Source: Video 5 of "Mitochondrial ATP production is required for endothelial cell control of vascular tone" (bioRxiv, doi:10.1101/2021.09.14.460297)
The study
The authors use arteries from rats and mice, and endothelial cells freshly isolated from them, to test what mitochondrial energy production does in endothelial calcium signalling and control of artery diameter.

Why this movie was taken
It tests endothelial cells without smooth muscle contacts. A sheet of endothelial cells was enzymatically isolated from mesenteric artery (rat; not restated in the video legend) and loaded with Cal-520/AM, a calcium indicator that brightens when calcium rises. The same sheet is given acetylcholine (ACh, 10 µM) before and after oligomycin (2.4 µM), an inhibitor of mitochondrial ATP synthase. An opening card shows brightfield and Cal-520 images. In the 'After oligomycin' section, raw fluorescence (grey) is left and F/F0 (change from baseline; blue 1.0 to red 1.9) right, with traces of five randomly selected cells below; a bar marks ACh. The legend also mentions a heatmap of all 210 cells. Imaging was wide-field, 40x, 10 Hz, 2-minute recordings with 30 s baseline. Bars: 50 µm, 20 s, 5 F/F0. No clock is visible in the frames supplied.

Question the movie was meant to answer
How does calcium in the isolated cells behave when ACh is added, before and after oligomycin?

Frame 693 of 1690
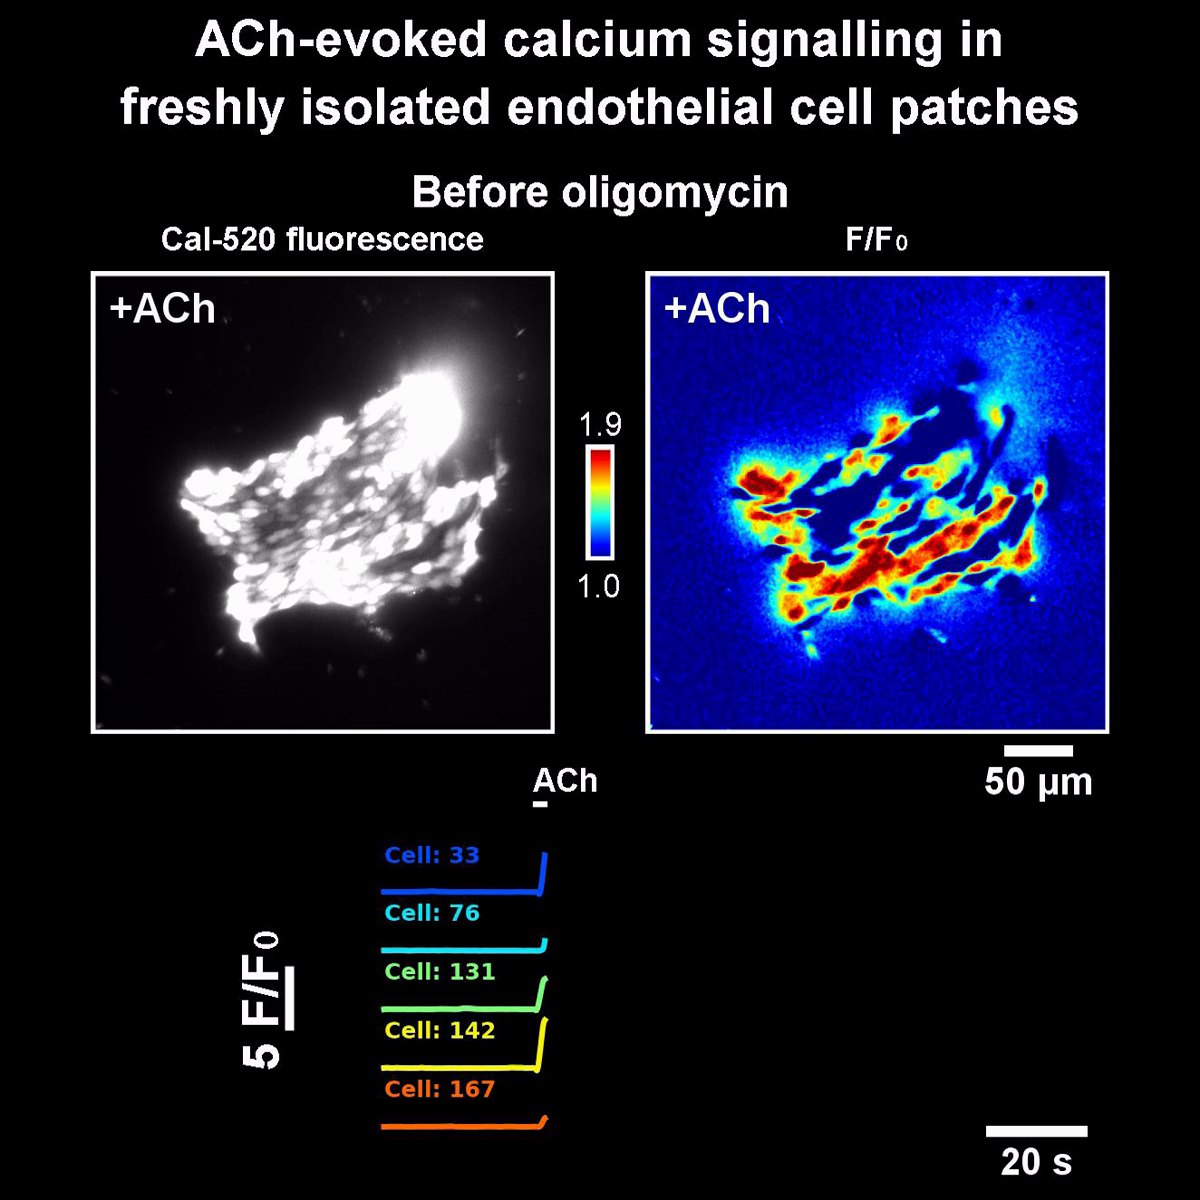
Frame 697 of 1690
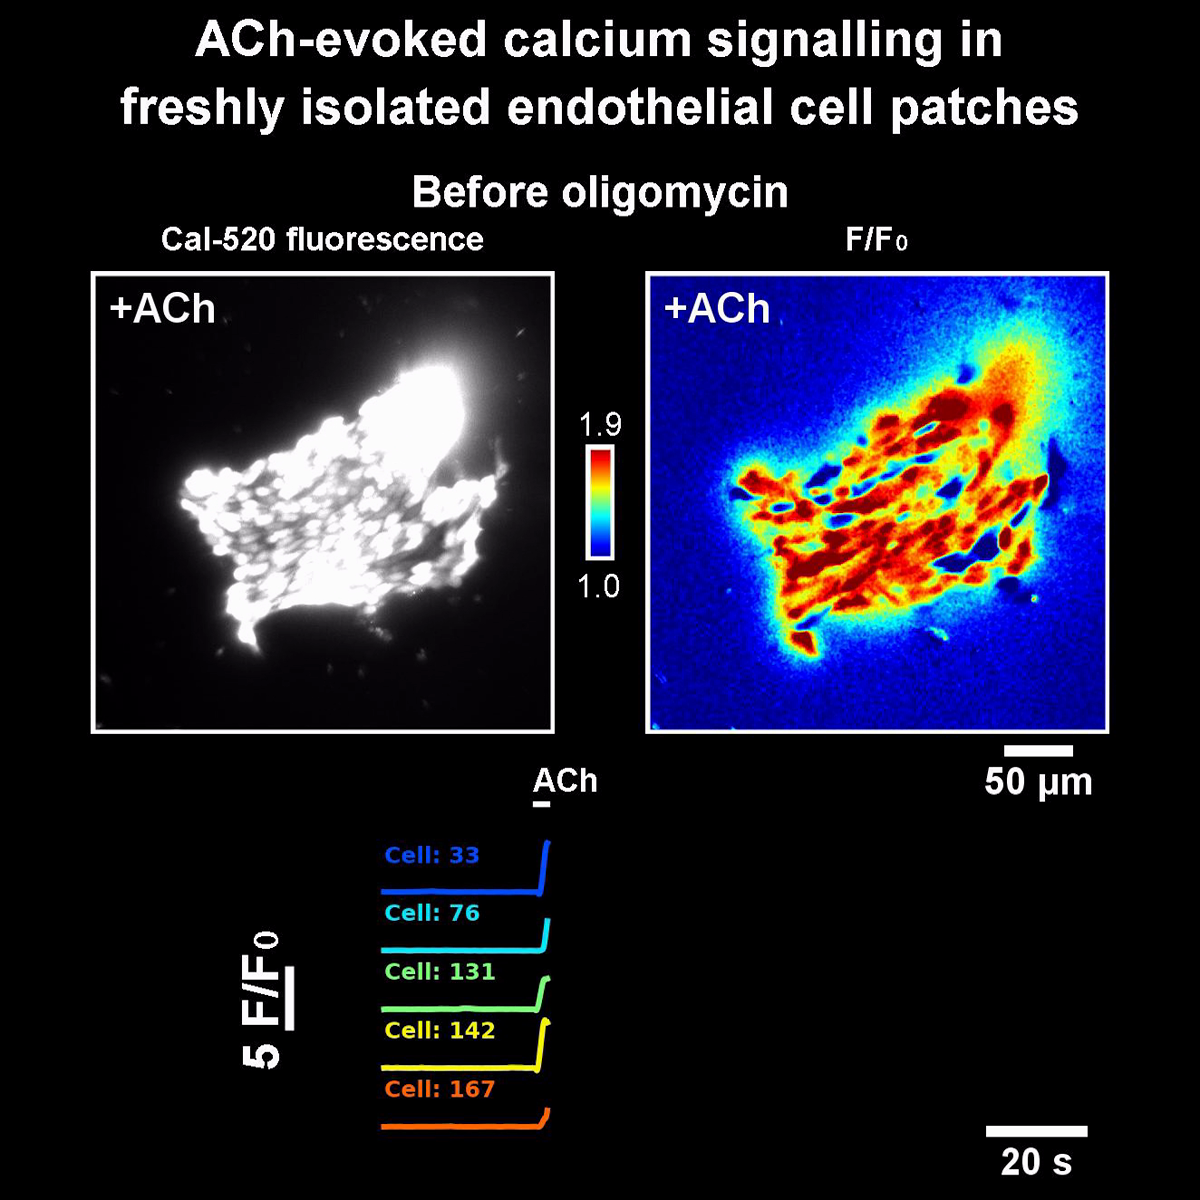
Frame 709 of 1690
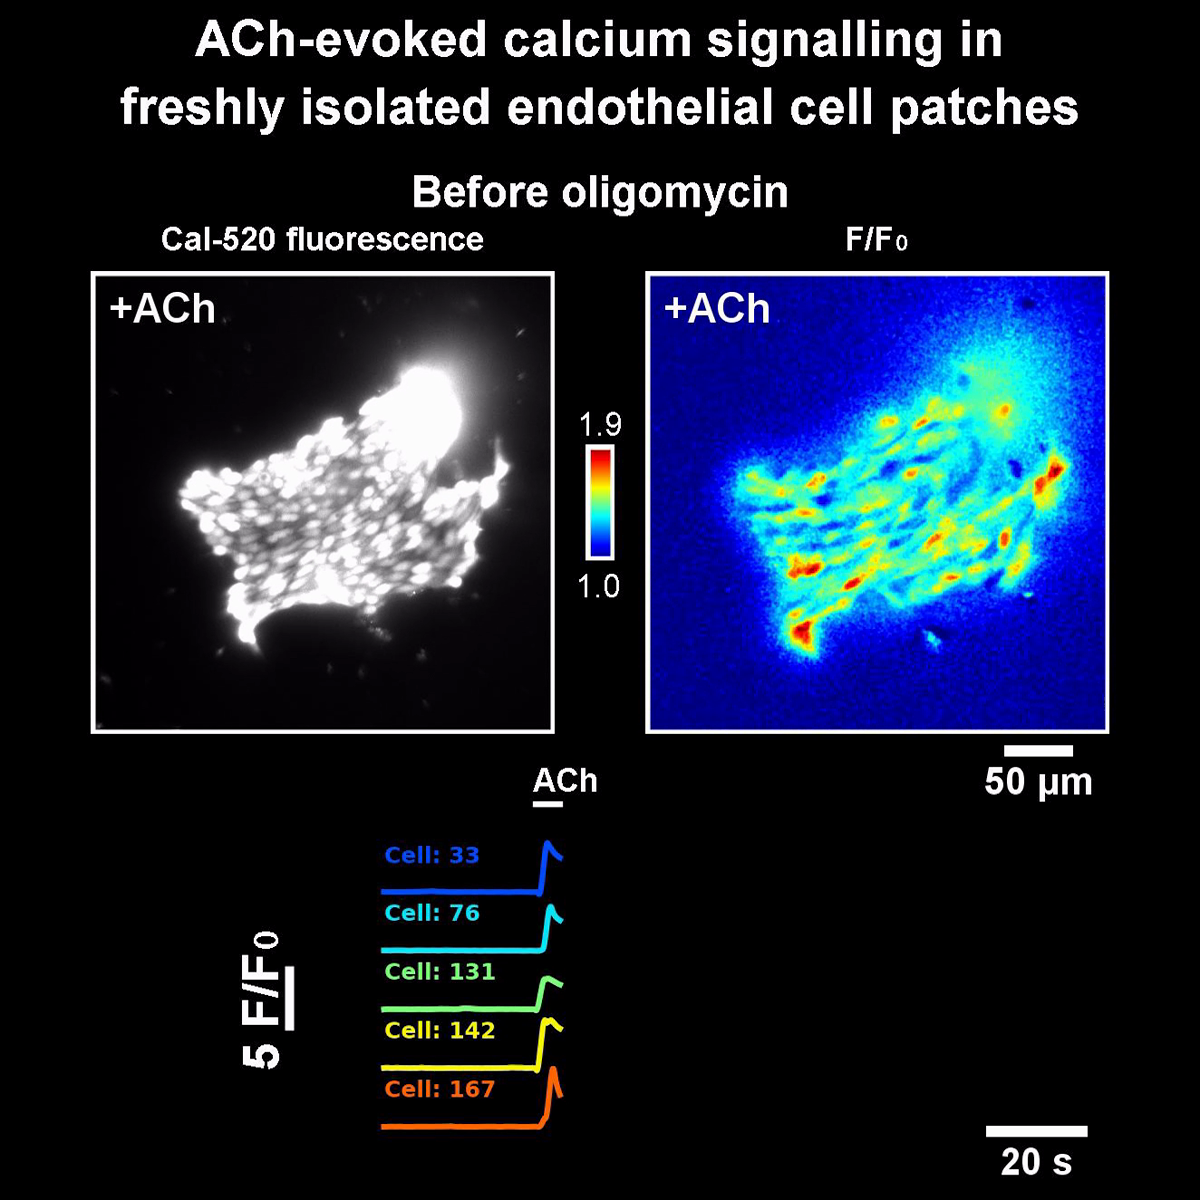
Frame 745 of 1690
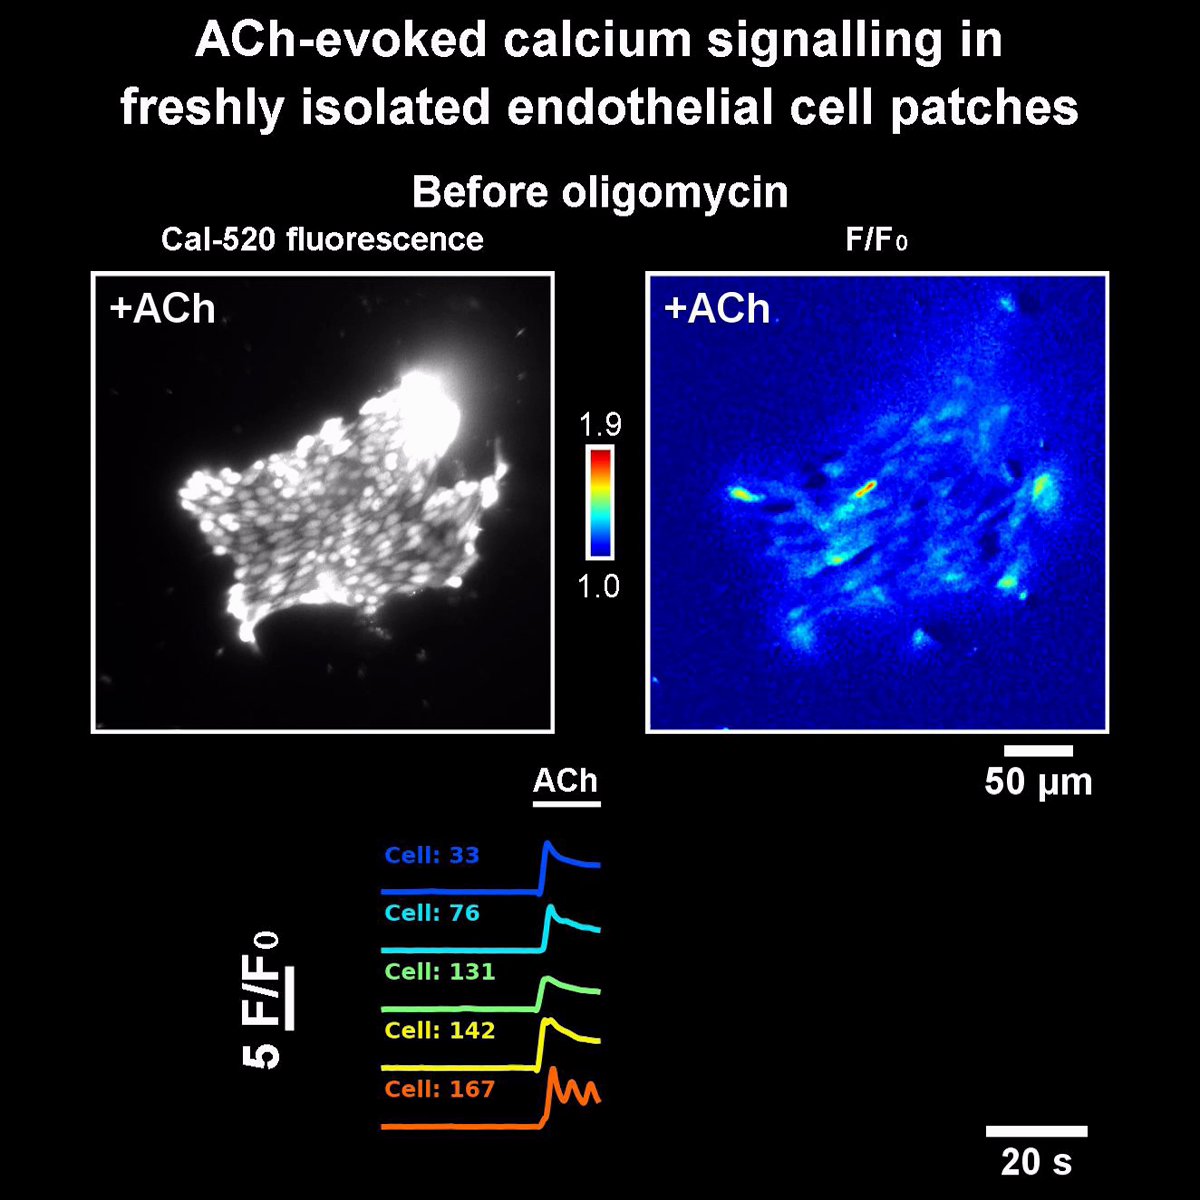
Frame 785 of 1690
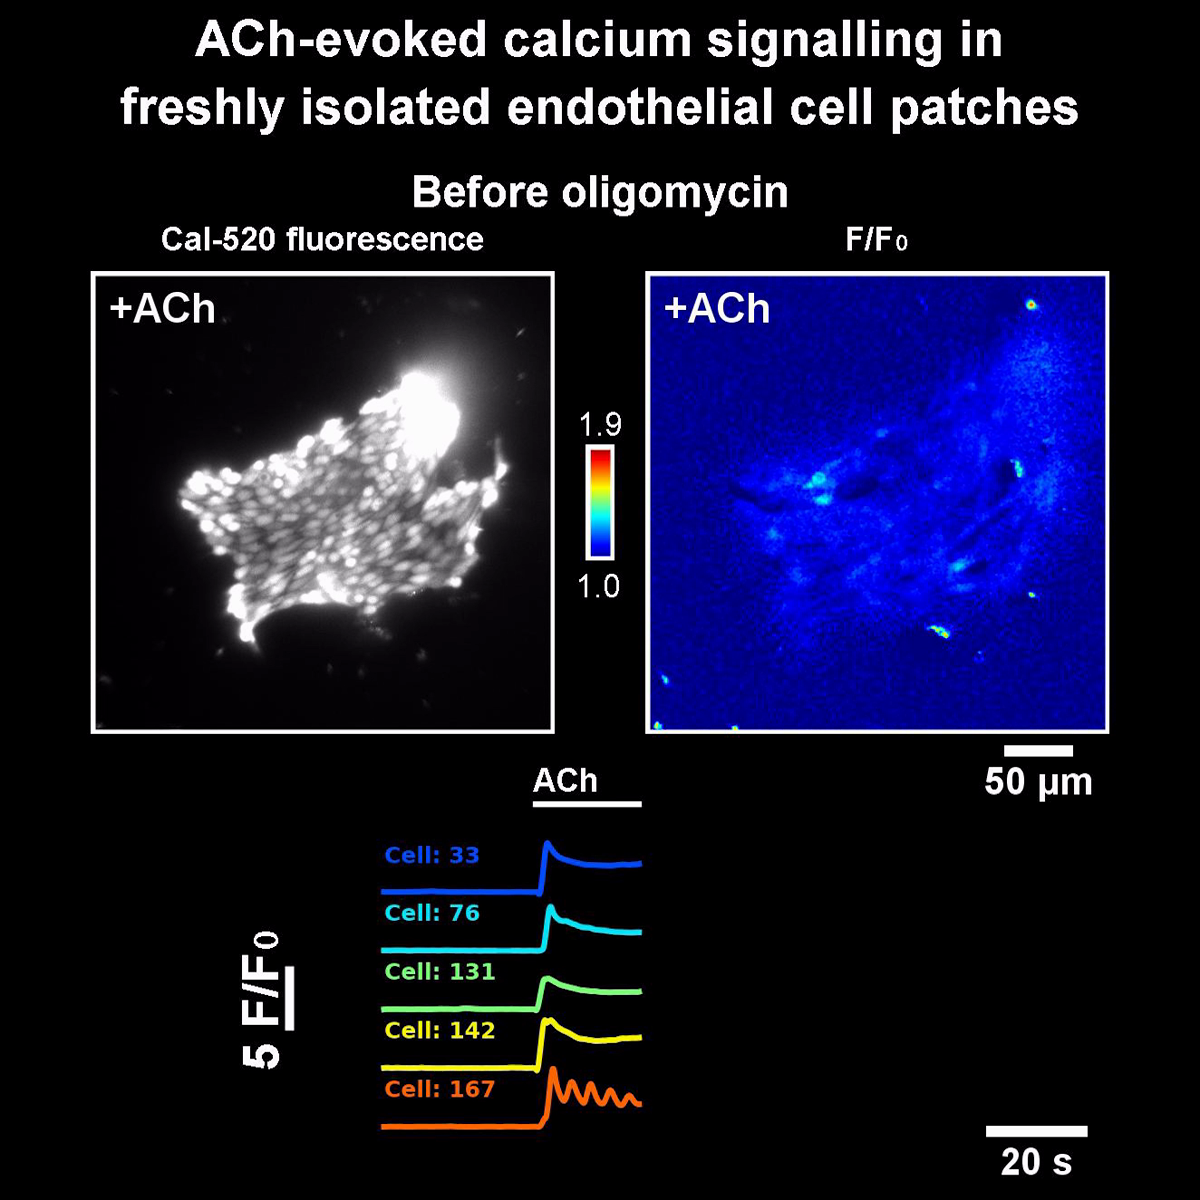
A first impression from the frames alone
The sheet's recruitment order before oligomycin partly predicts which cells still respond after it. Frames: at 693 the lower interior band and the 131 margin are already high while much of the upper interior and the 167 region lag. At 1273-1458 the surviving responders lie largely in that same band and at the margin, the upper interior stays dark and 167 is nearly flat. Cell 142 is a counterexample: it led before but barely moved after. Inference: low mitochondrial ATP may act mainly by raising each cell's existing threshold for IP3-driven release, so that low-sensitivity cells drop out first, rather than silencing cells at random. The exception suggests a second variable, such as glycolytic capacity. I matched positions by eye, and the first map's high reference affects who looks late.

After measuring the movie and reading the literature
Early-responding artery cells more often resist ATP block
In one isolated sheet and one intact artery, the fifth of artery-lining cells whose calcium rose first to acetylcholine kept a response after mitochondrial ATP synthase was blocked more often than the rest (21 of 42 against 45 of 167 cells, and 16 of 39 against 11 of 155), although many early cells fell silent and no drug-free repeat shows that the block is the cause.

Two limits come first. No movie repeats acetylcholine without oligomycin, so the drug cannot be shown to select the cells. And one test of a simple threshold shift, whether survivors fire in the same order again, came out against it.

Oligomycin silences most endothelial cells, but some still answer acetylcholine. The first reader thought these were the cells recruited first, and named a lower band of the sheet. The band argument fails. The first colour map uses a reference 2.3 times resting level, the second a near-true baseline. In raw fluorescence, 22 of 36 lower-interior cells survive against 11 of 82 upper, yet the lower cells did not start earlier (p 0.65).

A cell-by-cell link remains. In Video 5, 21 of the 42 earliest cells keep a response, against 45 of 167 others; the correlation is weak (rho -0.24), beyond spatial surrogates, and about -0.4 relative to neighbours. It falls to about -0.16 when scattered light is corrected on one side only, is absent at the margin, and only 5 of the 12 very earliest cells survive. Five of the 15 strongest survivors were in the later half. Cell 131 fits, 142 fits poorly, and 167 was mid-order.

Video 4, one intact artery, shows it more clearly: 16 of the 39 earliest cells survive against 11 of 155 others (rho about -0.41). At a stricter cut this shrinks to 5 of 39 against 6 of 155. Flow response before the drug, in the same field, predicts survival about as well (AUC 0.82 against 0.79) and predicts onset (rho -0.52). This suggests a lasting property of the cell, though shared optics could contribute: first peak and sustained level also separate survivors.

What is seen is a bias, in one sheet and one artery. What is inferred is that cells differ in readiness for IP3-driven release and that ATP loss silences the least ready first. Run-down, optics and unequal glycolytic reserve remain open. The sheet itself is unusual, keeping about 30% responders when the other four kept almost none (Fig 6).

The figures of these experiments (Figs 5 and 6) and the passages read plot no link between onset and survival. The same laboratory had shown that cells differ in acetylcholine sensitivity and that sensitive cells start the response; what is added is the link to response under oligomycin. The full 10 Hz data from every artery and sheet, with a vehicle repeat and a low-dose test in the same cells, would decide it.

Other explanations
1. Desensitisation or run-down on a second exposure, sparing sensitive cells (about 20%). For: no vehicle repeat found in the passages read. Against: the lab's 2016 repeated ACh gave about equal amplitude and a repeatable pattern, in another protocol; spontaneous and flow activity also vanish here.
2. Optics, focus or dye loading making cells look both earlier and larger (about 15%). For: saturation, scatter, clipped maps; peak AUC 0.70 in Video 4; flow shares the optics; one-sided halo correction lowers rho to -0.16. Against: brightness covariates, two-sided halo subtraction, half-rise timing.
3. Glycolytic reserve or incomplete block per cell, onset only a correlate (about 12%). Not measured.
4. ACh delivery or position (about 8%). For: spatial clustering. Against: neighbour residuals remain; flow predicts.
5. Gap-junction spread making some survivors passengers: chains are visible in Video 5. Not tested.

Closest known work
Nearest, opened in passages: PMC4836367 (FASEB J 2016, same lab). Same: endothelial cells have individual ACh sensitivities, the sensitive few start, higher dose recruits the rest, and the pattern repeats on repeated ACh. Differs: no mitochondrial block. Left as new: the link from first onset (and flow response) to keeping an ACh response after oligomycin, in two preparations.
PMC6341391 (JBC 2018, passages): mitochondrial inhibitors reduce endothelial IP3 signalling; oligomycin alone leaves the store unchanged. No survivor analysis in the passages read.
PMC9909368 (passages): published form of the source.
PMC6700393 (passages): review of sensitivity heterogeneity.
PMC7538703, PMC12621180: search openings only.

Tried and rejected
Order read from the first colour map (reference too high). Lower band recruited earlier (p 0.65). Frame-688 signal as predictor (0.02). Margin cells (-0.05). Conserved order among survivors (0.13 and -0.02). First peak in Video 4: rho with amplitude 0.13, surrogate p 0.16, but it does separate survivors from the rest (AUC 0.70, p 0.001), so it is not dismissed. Flow as the whole explanation (onset partial -0.32 remains). Drift. Colour-only dot detection. Thresholds and regions were chosen after seeing the data.

